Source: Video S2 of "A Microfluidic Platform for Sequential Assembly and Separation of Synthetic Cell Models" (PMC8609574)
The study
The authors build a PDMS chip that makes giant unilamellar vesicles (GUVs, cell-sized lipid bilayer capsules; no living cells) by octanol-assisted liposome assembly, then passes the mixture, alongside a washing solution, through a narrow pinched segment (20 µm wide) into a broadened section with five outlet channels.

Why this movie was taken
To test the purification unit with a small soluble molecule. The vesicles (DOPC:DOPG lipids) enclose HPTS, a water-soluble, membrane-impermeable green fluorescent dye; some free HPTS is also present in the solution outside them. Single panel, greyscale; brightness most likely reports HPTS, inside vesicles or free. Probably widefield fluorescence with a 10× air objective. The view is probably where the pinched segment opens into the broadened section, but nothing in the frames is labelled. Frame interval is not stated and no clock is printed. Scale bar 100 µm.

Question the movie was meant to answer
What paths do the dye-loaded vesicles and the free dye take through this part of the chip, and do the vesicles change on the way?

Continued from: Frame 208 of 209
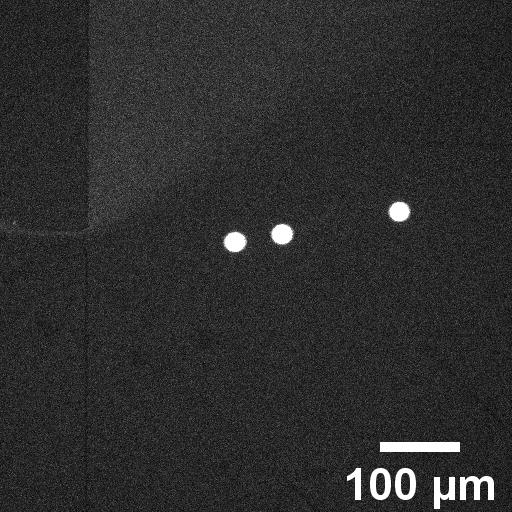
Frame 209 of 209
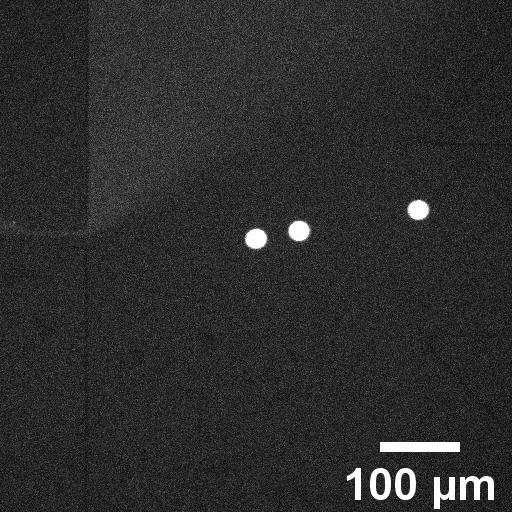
The widening flow has nearly finished bunching the rear pair: the last GUV slows from about 31 to 27 µm in this frame, the middle one moves about 22 µm, and their centres close only from 60 to 55 µm. The leader, at the entrance to the middle outlet where earlier vesicles sped up, advances about 24 µm and begins to draw ahead. All three still drift toward the dye side. The rear GUV rounds slightly, to about 28 by 25 µm, as expected from fading blur, and none sheds visible HPTS.

The HPTS line and the fan are steady within noise, so free dye keeps arriving along the pinch wall as the vesicles pass.

By the last frame, the movie supports separation of large GUVs from most free dye without visible rupture. Every large GUV followed far enough has entered the middle outlet, while the dye margin points into the outlet beside it. Slow leakage, and what happens farther down the outlets, remain unseen.

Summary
The chip washes synthetic cells by where their centres sit in laminar flow. The wash presses the sample against one pinch wall. Dissolved HPTS stays in that thin layer, while a GUV's radius keeps its centre farther out, and the broadening channel magnifies the difference.

Free dye fans out along one side throughout (frames 1–209), steady within noise except for a slight dip at its near corner, on average, as a GUV emerges. GUVs of about 26 µm cross nearly dye-free solution into the middle outlet, whose dividers are faintly visible: one is gone by frame 18, others pass in frames 51–163 and three more in frames 197–209, after a lull (frames 164–196). A 20 µm GUV (frames 32–39) runs slightly nearer the dye, and a vesicle of about 10 µm (frames 46–58) follows the dye margin toward the neighbouring outlet.

Most GUVs brake from about 55 to 20 µm per frame, then quicken to about 30 entering the outlet. One is caught entering the pinch (frame 94). A pair closes up by frame 119 and travels as a doublet to frame 136 without merging. Elongation follows speed while width stays near 25 µm, so it is mostly motion blur.

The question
The movie answers the question largely. Free HPTS turns along one side, its margin pointing into the outlet beside the middle one, with none detectable in the middle outlet that large GUVs take (frames 1, 117, 129, 163, 209). Separation is less complete for small vesicles, which stay near the dye margin (frames 46–58, 123–134).

Large GUVs end round, with no visible shrinkage, plume or rupture, and even the touching pair does not merge (frames 117–136). Saturated HPTS signal would hide modest leakage or dye exchange. The squeeze is glimpsed only as a blurred streak filling the pinch (frame 94), and without a frame interval absolute speeds and residence times are unknown.

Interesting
1. GUVs of about 26 µm share nearly one path, perhaps because they fill the pinch and are centred by both walls, whereas a 20 µm GUV ran about 10–15 µm nearer the dye and a 10 µm vesicle far nearer. A fainter body of about 7 µm broke the order, running farther from the dye than the 10 µm vesicle, so size is not the only control. Saturation may inflate widths. Test: plot path against diameter, from 5 to 40 µm, and measure dye in each outlet.

2. The doublet turned with the flow, stayed joined, moved slower than single GUVs and lay about 20–25 µm farther from the dye side. A single GUV in view at the same time took the usual path, which argues against a change in flow. Contact is likely, adhesion uncertain, and the effect rests on one pair. Test: compare many pairs, vary DOPG and salt, and load two dyes to detect exchange.

3. The 20 µm GUV moved more than twice as fast as 26 µm GUVs at the same distance (frames 32–39), and a small body about twice as fast as the doublet (frame 127). Large GUVs may settle near the floor or drag on both surfaces; for the 20 µm GUV a brief flow surge is also possible. The speed differences are clear, their cause a guess. Test: match inner and outer densities and image vesicle height confocally.

